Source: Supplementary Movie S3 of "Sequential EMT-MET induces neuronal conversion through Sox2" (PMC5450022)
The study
The authors culture mouse embryonic fibroblasts (MEFs) in a defined serum-free medium, 5C (DMEM/F12, N2, bFGF, leukemia inhibitory factor, vitamin C and 2-mercaptoethanol), which they had earlier reported to give neuron-like cells, and study how cells change during this induction phase.

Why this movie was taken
It is one of three live-imaging examples used to follow individual cells and their descendants. MEFs were plated on Matrigel in 6-well plates, at 20,000 cells per well for tracing. Transmitted-light greyscale images, one field, no fluorescent marker. The paper sorts cells by shape: neuron-like (length over 5 times width, at least two neurite outgrowths), shrunken (small, nearly round, high nucleus-to-cytosol ratio), MEF-like (large, low nucleus-to-cytosol ratio) and unclassified. About one frame per hour; the clock (h:min:s) runs from 0 to about 337 h 51 min (14 days). The methods count hour 0 as the change from serum medium to 5C. Scale bar 200 µm.

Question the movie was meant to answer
How do the shape, number and position of the cells change over two weeks in 5C medium, and what kinds of cells arise?

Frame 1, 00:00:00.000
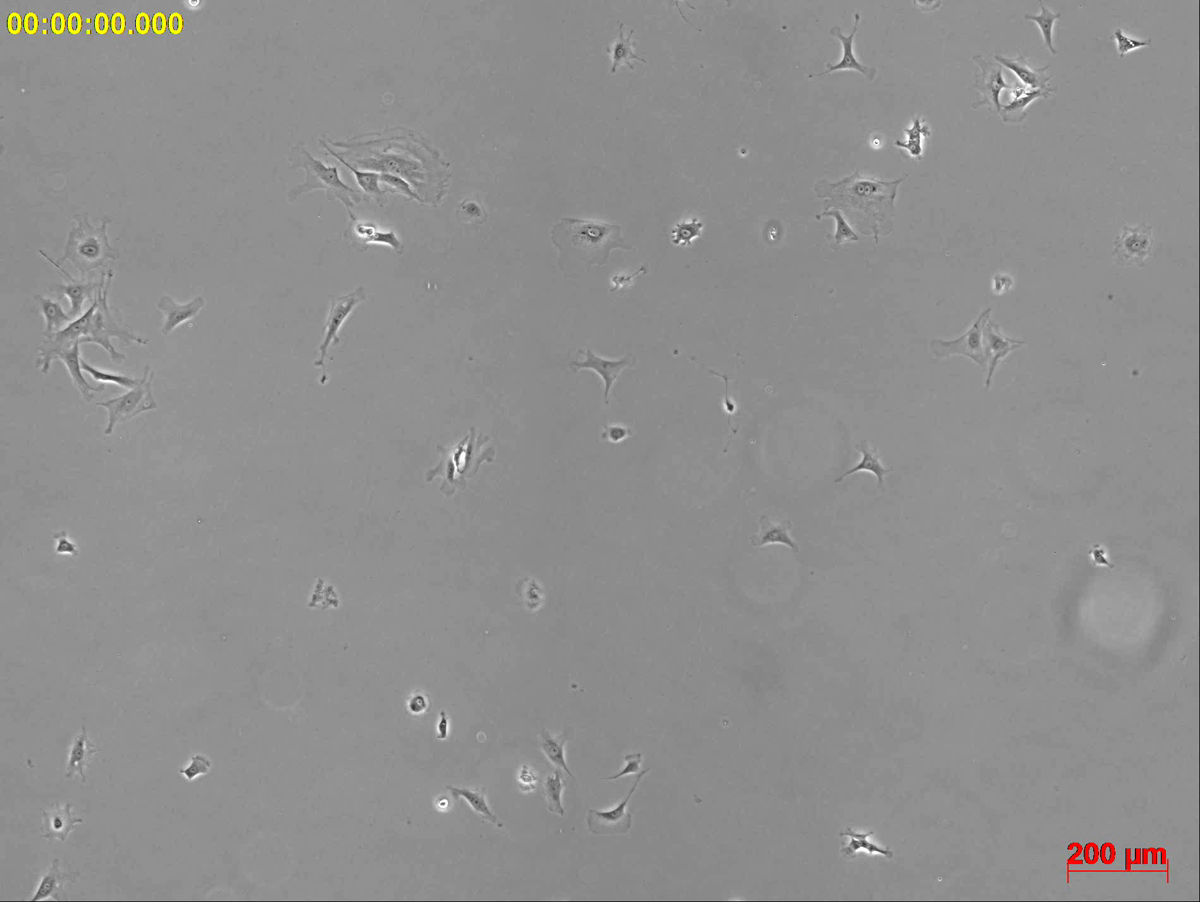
Mouse embryonic fibroblasts are a mixed primary population of mesenchymal cells that grip matrix through integrins, spread by pushing out actin-rich lamellae, and pull on their attachments with actomyosin. Serum normally sustains this state with growth factors, adhesive proteins and lipids such as LPA that activate Rho. The switch to 5C removes those cues and leaves bFGF, LIF, the insulin-containing N2 supplement and antioxidants on a laminin-rich Matrigel. The experiment asks whether the cells then persist, die, divide or change identity. Following lineages matters because neuron-like cells could arise by conversion of fibroblasts or by expansion of rare neural or neural crest-derived cells already in the preparation, and because shape alone does not prove neuronal fate.

At hour 0 the culture is sparse, roughly fifty cells alone or in small groups, with ample free matrix to migrate into. Many are MEF-like: broad, thin and polygonal, with clear nuclei and nucleoli, as in the overlapping clusters in the close-up. Others are stellate or spindle-shaped, and some are small, compact and phase-bright, probably incompletely spread, stressed or dying. One slender cell near the centre already bears two long, thin processes, so the starting population is varied and a thin shape at this point cannot be credited to 5C.

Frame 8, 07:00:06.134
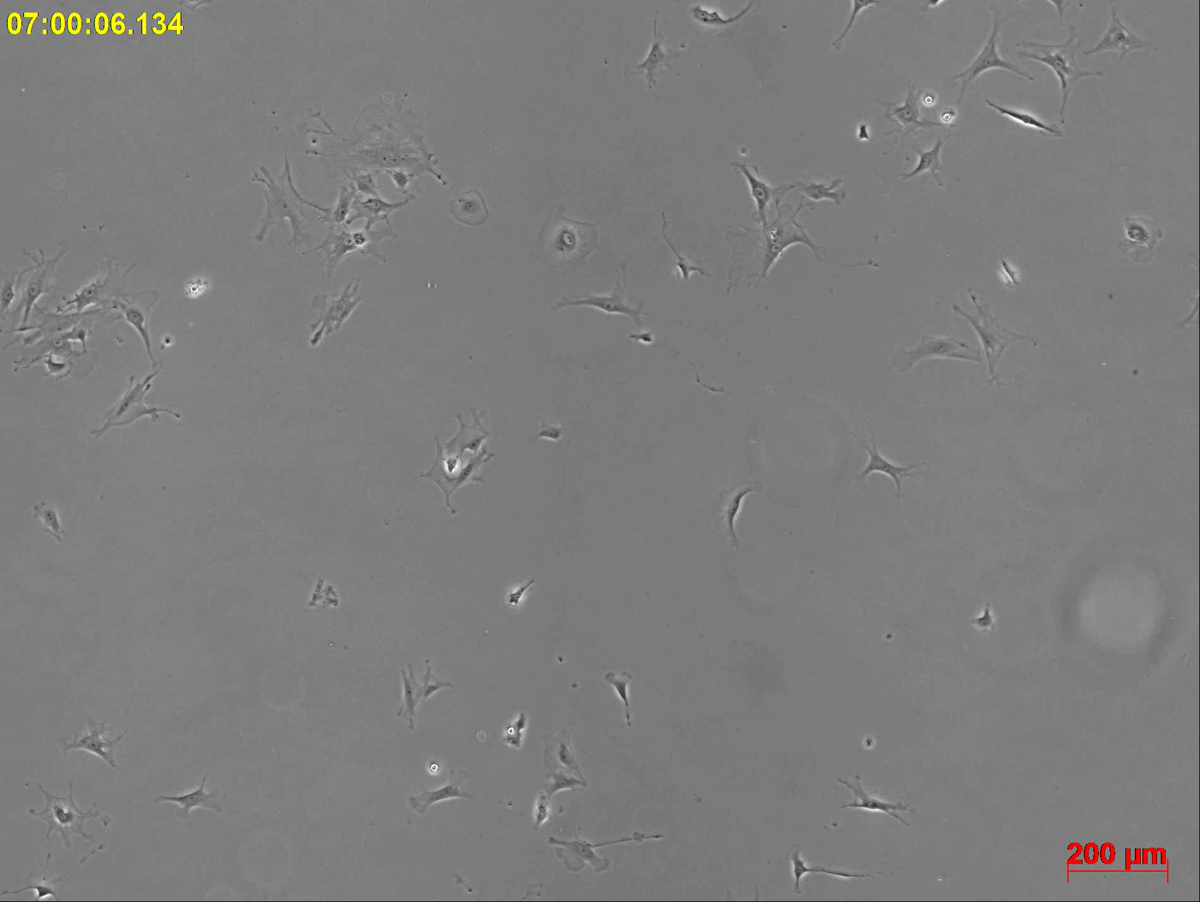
The fibroblasts are attaching, spreading and migrating in the first hours, and their number changes little. Several compact, spiky or round cells flatten into stellate cells, including the spiky one near the upper middle and the round cell among the lower group. This corrects my earlier emphasis on stress or death: at least some were simply incompletely spread.

Shape is reversible within hours. One broad MEF-like cell became a long spindle by about 2 h, then widened again, leaving a tail fragment on the matrix. Lamella protrusion, adhesion turnover and actomyosin retraction probably drive this, rather than a change of identity.

The slender central cell moves its soma steadily along one leading process while the other trails, thin and long. That resembles migrating neural or glial precursors, but elongated mesenchymal cells can also do it. A cell beside the left cluster has just rounded up brightly, which could be mitosis or death; no division is clear yet.

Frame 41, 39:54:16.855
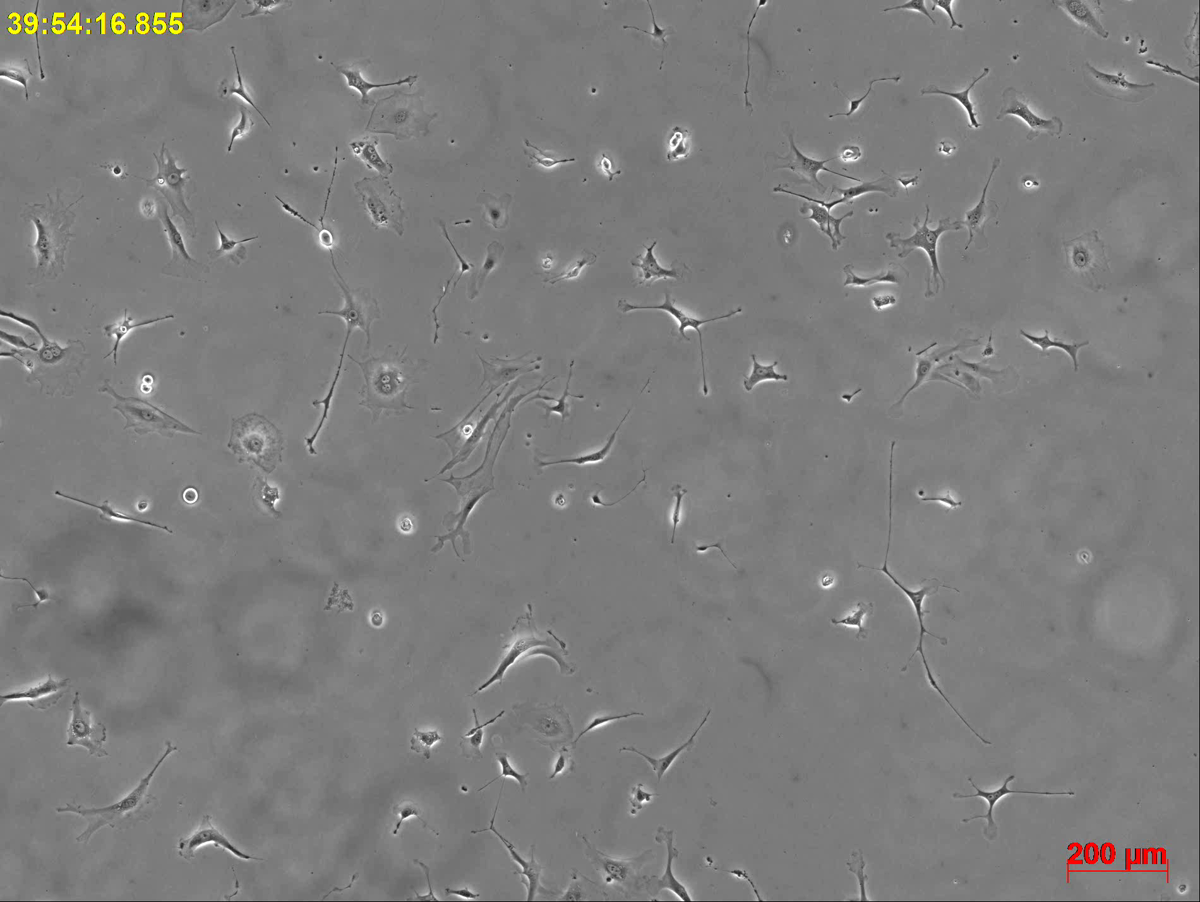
The fibroblast culture is growing and changing shape at once: attached cells roughly double, to around ninety or a hundred. Division is directly visible in a small group left of centre. Two flat cells carrying a bright compact cell have stayed together from 0 h; between about 25 and 29 h each is replaced by two smaller cells with dense nuclei, and by 40 h they form a tight stack of about six MEF-like cells, while the other early clusters scatter. bFGF and insulin probably drive this; migration into the field may add cells elsewhere.

The slender two-process cell divides too. It can be followed almost hour by hour, least securely at 22–23 h when its soma jumps about 90 µm. At about 33 h it rounds slightly, and an hour later two small wedge-shaped cells lie mirror-image, joined by fine processes. Both keep long thin processes at 40 h. A cell that divides is not a postmitotic neuron, so a neural or glial-like precursor, or a slender mesenchymal cell, is more likely.

Many other cells draw in their lamellae to small bodies with thin processes, and arrays at right and upper left span about 600 µm, each perhaps more than one cell. Reduced Rho-driven contraction without serum probably favours this. Broad MEF-like cells persist alongside, so the response is uneven.

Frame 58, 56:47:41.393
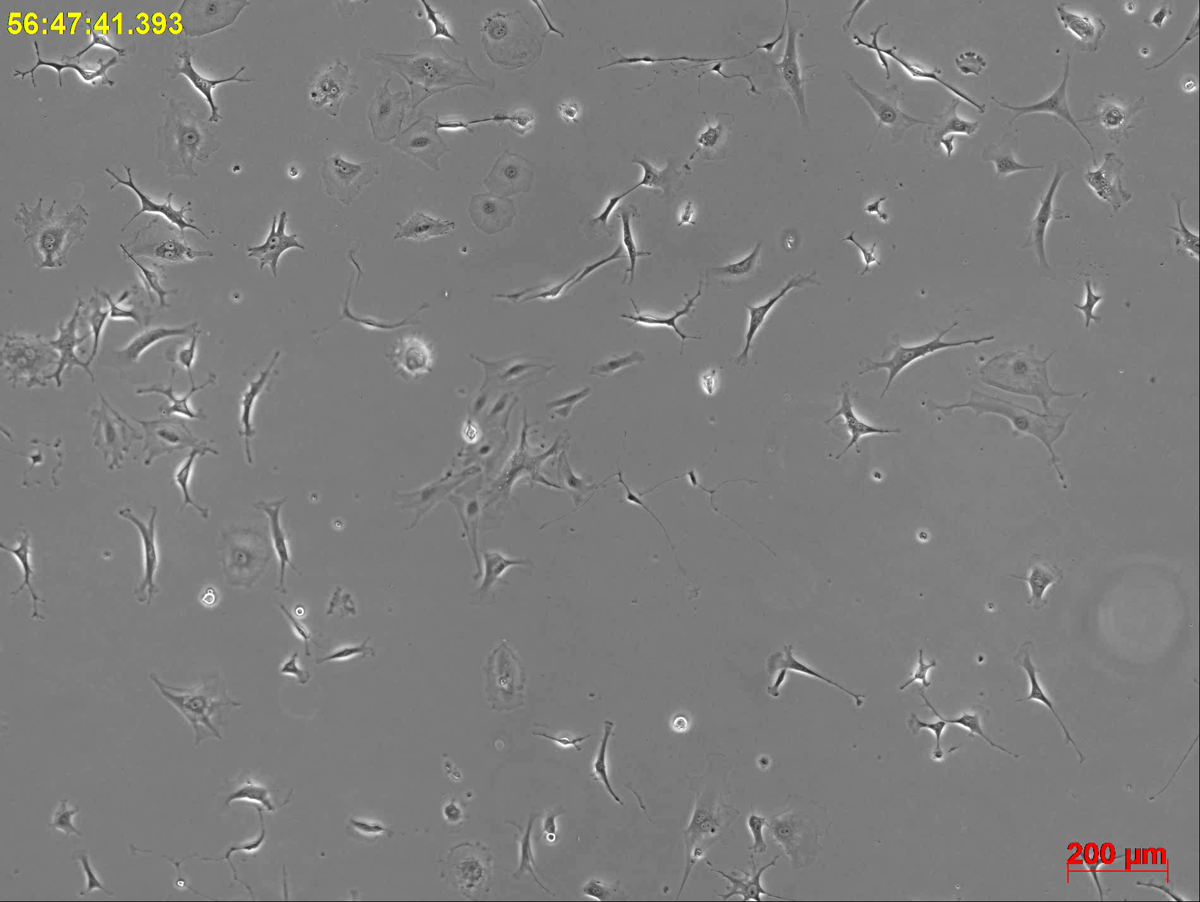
The culture's elongated shapes prove unstable, while the attached population stays near a hundred cells, division in some being balanced by loss or departure of others. The long array at right breaks up between about 43 and 45 h, one stretch lingering as a thin strand, so it was a passing arrangement. The central group, in contrast, stays together and reaches about ten flat MEF-like cells.

At 52:46 the cells are still extended, but by 53:48 many have pulled in their processes together and become compact or round, and most re-spread by 56:47. The background brightness and floating shadows change in the same hour. A medium change is the likely trigger, since the authors' earlier 5C protocol replaced half the medium every two days (PMC4696146); actomyosin contraction fits the recovery better than synchronized death.

Broad MEF-like cells remain common. Two small-bodied cells near the centre, the neuron-like shape of the study's criteria, carry very fine, long processes through the disturbance. Both trace back frame by frame to the pair born when the slender early cell divided at about 33–34 h. Their form therefore descends from a cell already slender at 0 h, not from a flat fibroblast converting in view.

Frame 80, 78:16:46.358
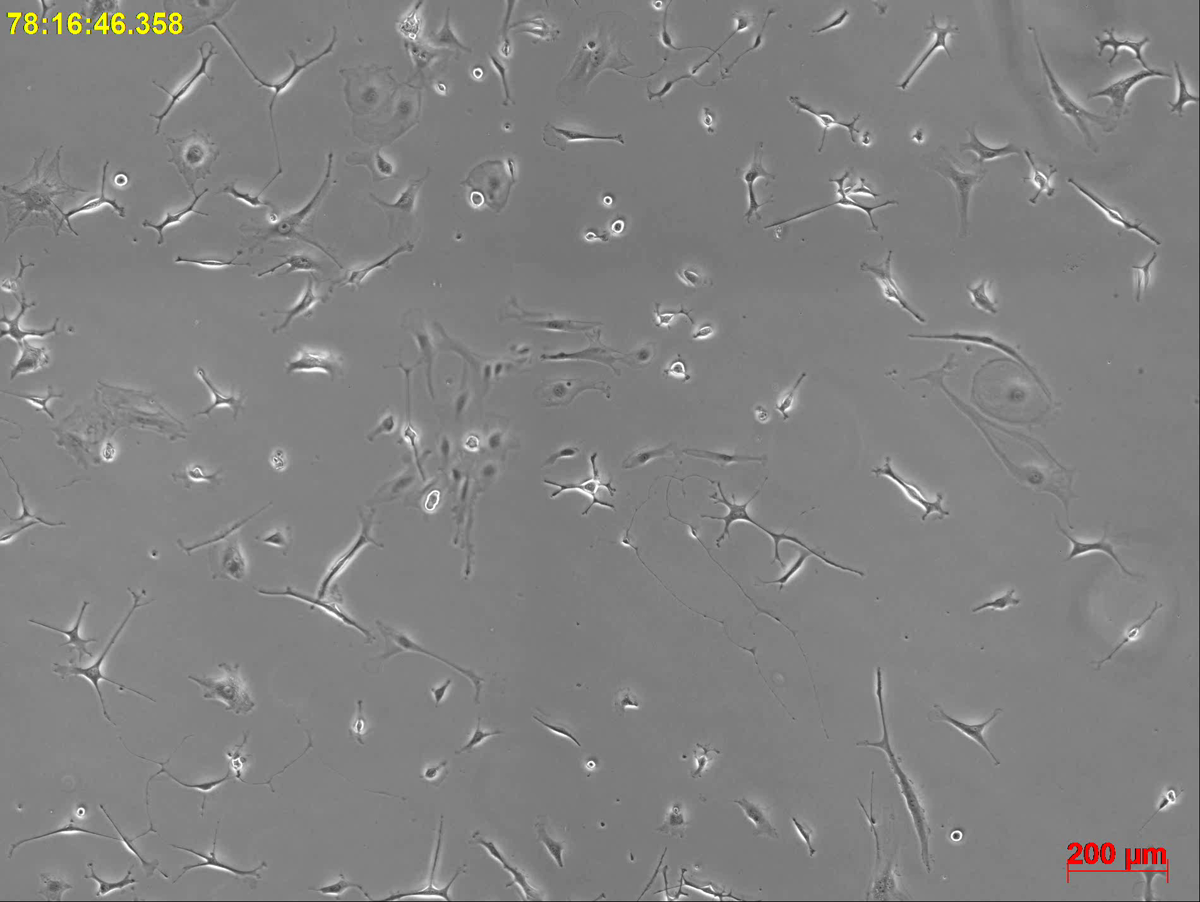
The two small-bodied sister cells near the centre are still building neurites: their somas drift only 100–150 µm in about 21 h while their fine, beaded processes lengthen from about 250 to as much as 500 µm. Sustained growth over a day makes brief stretching unlikely and probably reflects microtubule-supported extension led by growth cone-like tips. It strengthens the neuron-like reading, and both cells remain in the lineage of the slender early cell.

Another cell shows that such shapes can be temporary. Left of the central cluster, it trails a long beaded process at 60–64 h, then largely loses it by 67 h as its soma moves into the cluster.

The central flat group is proliferating. It goes from about eleven nuclei at 61 h to about twenty at 78 h, and near 72 h one flat cell beside the neuron-like pair gives way to two small round cells with dense nuclei, a division. Arrivals add to the count. Outside it, overall number stays near a hundred, so expansion is local.

Several very flat MEF-like cells hardly move, notably the large one at right, while stellate cells around them keep remodelling. Of a flat pair above the cluster, only one remains clearly visible after 74 h, beside a bright body, so death or detachment is possible.

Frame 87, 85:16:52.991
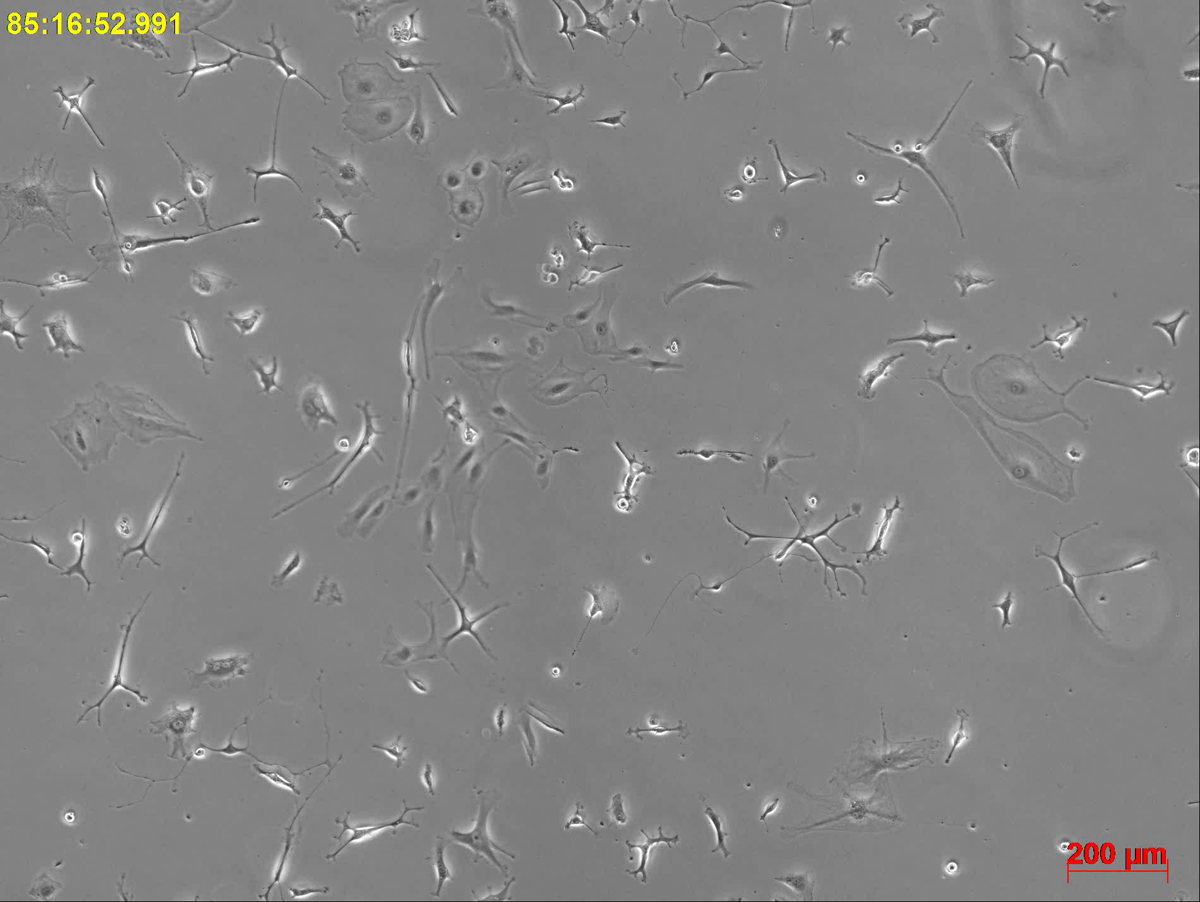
One of the two central neuron-like sisters is lost and the other prunes its arbor. Both still bear long beaded neurites at about 81 h; granular debris then lies beside one soma, its process of roughly 450 µm disappears within an hour, and the soma itself is gone by about 83 h, so death or detachment is likely. Its sister survives, rearranging its branches hourly, and at 85 h carries shorter, curved processes of about 300 µm. Long neurites in this medium are thus neither permanent nor a guarantee of survival. At lower left, another small group of cells still carries thin, beaded processes.

Elongation also runs both ways in fibroblasts. A spindle along the left edge of the central cluster steadily extends to about 400 µm, while a thick spindle at lower right apparently flattens between 81 and 83 h into a broad, MEF-like cell, probably through renewed lamella protrusion and adhesion.

The large flat cells at left and right remain anchored while their stellate neighbours migrate past. Above the cluster, a flat cell beside a bright body gives way to a compact group with distinct nuclei by about 80 h; division or cell arrival could explain it. Total number remains near a hundred.

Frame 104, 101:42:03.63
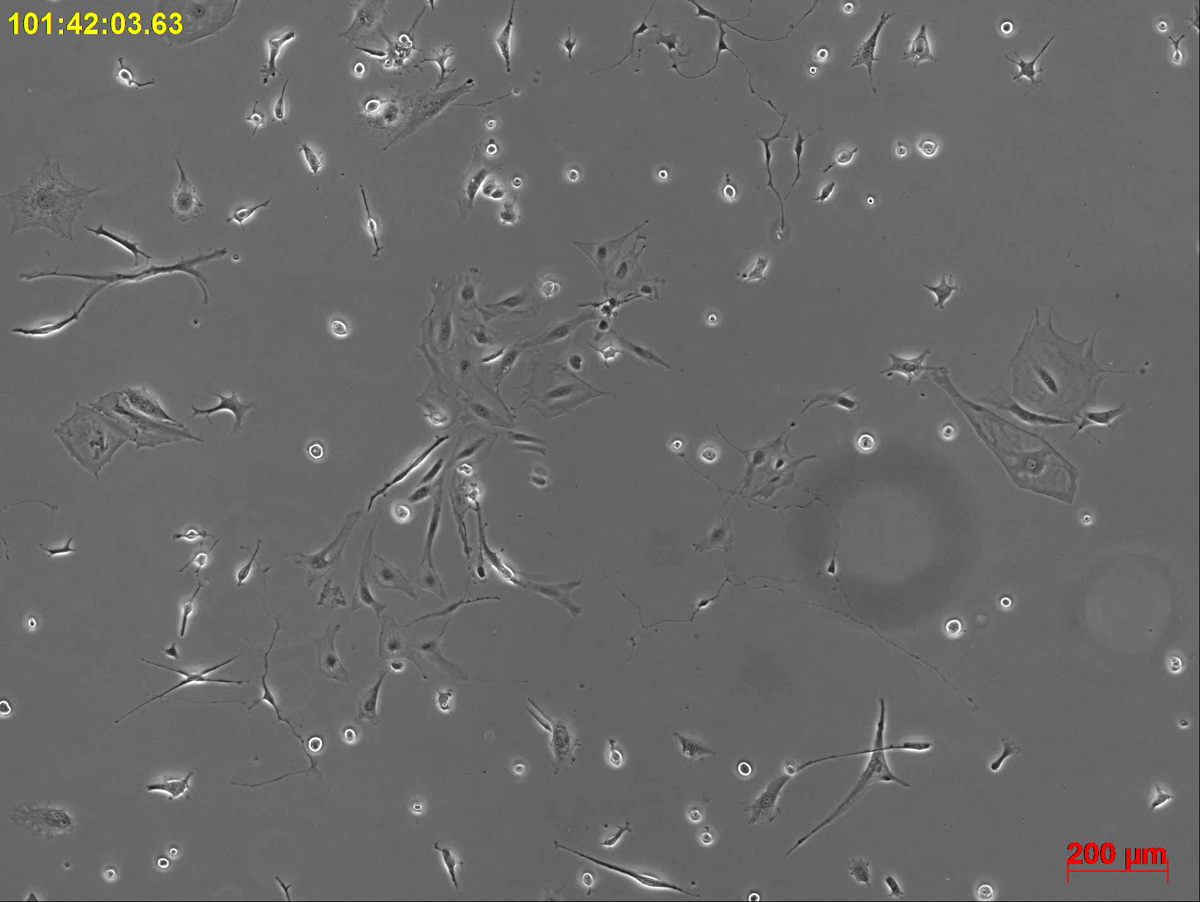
Most of the loosely attached stellate and spindle cells have abruptly lost their grip or contracted. They are still extended at the last recorded hour before the shock, about 100:30, yet by 101:42 dozens of bright, round cells are scattered across the field and many thin-armed cells are gone. The background darkens at the same moment, about 48 h after the rounding at 53:48, and the adjoining field in the companion movie rounds up at the same time, so a medium change probably triggered it. Death and detachment are possible, and only re-spreading would show which cells survived.

Attachment seems to decide who resists. The large flat cells at left and right largely stay spread, though the upper-left flat pair gives way to a retracted cell and a round body. The central cluster also holds; before the shock it had become a denser patch of thin cells with distinct nuclei, through division, arrival or both. Its 400 µm spindle had shortened by about 90 h.

The surviving neuron-like sister right of the cluster has regrown, its two beaded arms spanning roughly 600 µm by about 90 h. It and a second small-bodied cell keep their long processes through the disturbance, so strong retraction is a response of some cell types more than others.

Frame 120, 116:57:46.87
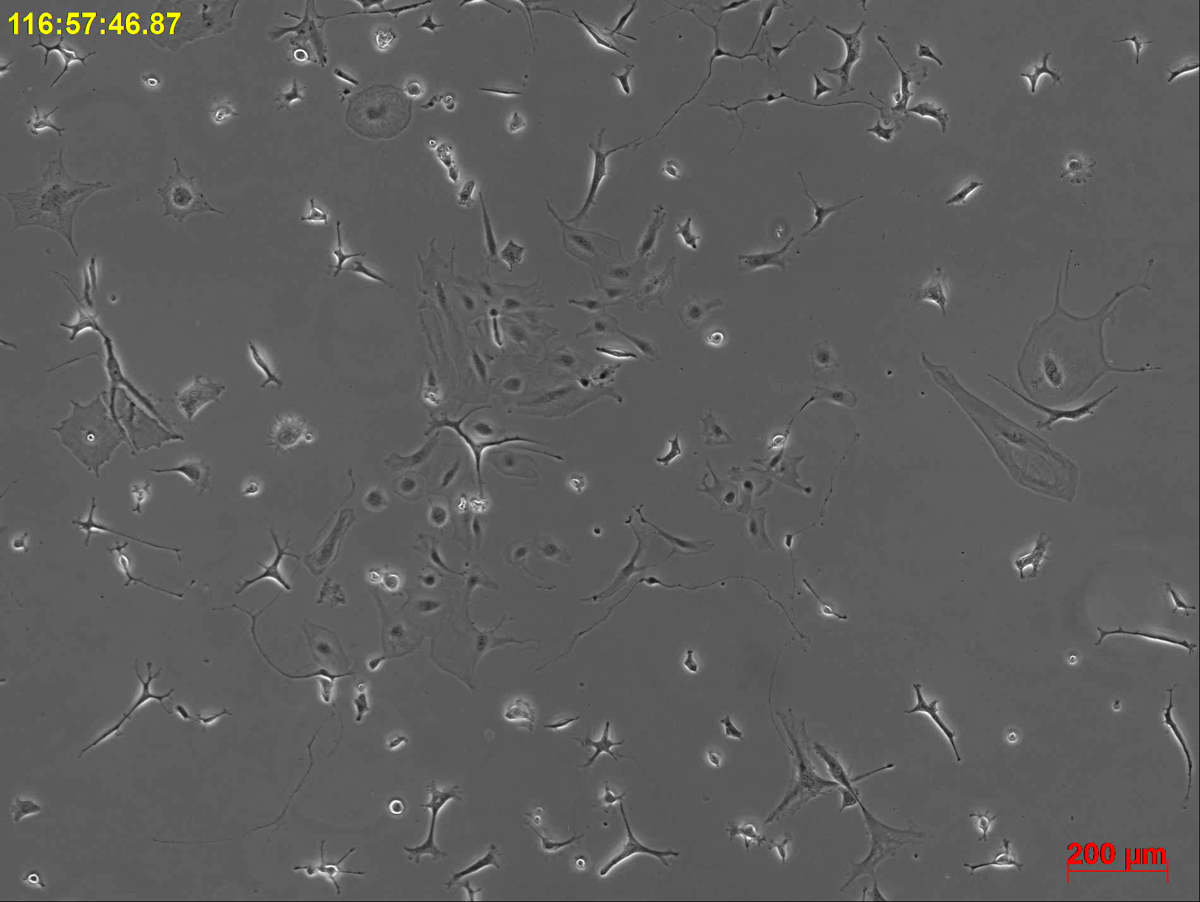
Most of the rounded cells survived the disturbance: by 104:42 the scattered bright bodies have largely given way to stellate and spindle cells. Recovery this fast favours reversible contraction, with adhesions and protrusions then rebuilt, over mass death. The retracted upper-left pair probably recovered in part too, since a very flat, disc-shaped cell occupies its place by about 106 h.

The central cluster goes the other way from its thin neighbours. Its lower spindles relax into broad, pale cells with distinct nuclei, forming a low, flat patch that probably reflects stronger adhesion and lower tension. One thick spindle on it becomes a three-armed cell by 113 h. At left, part of the long array opens into a many-armed cell by 109 h, then narrows into a column across the flat pair, so such shapes remain transient.

The upper large flat cell at right withdraws lamella between fixed points, leaving slender arms; its elongated neighbour barely changes. Two small-bodied cells right of the cluster still bear long beaded processes, one spanning roughly 600 µm, though continuity of identity is only probable.

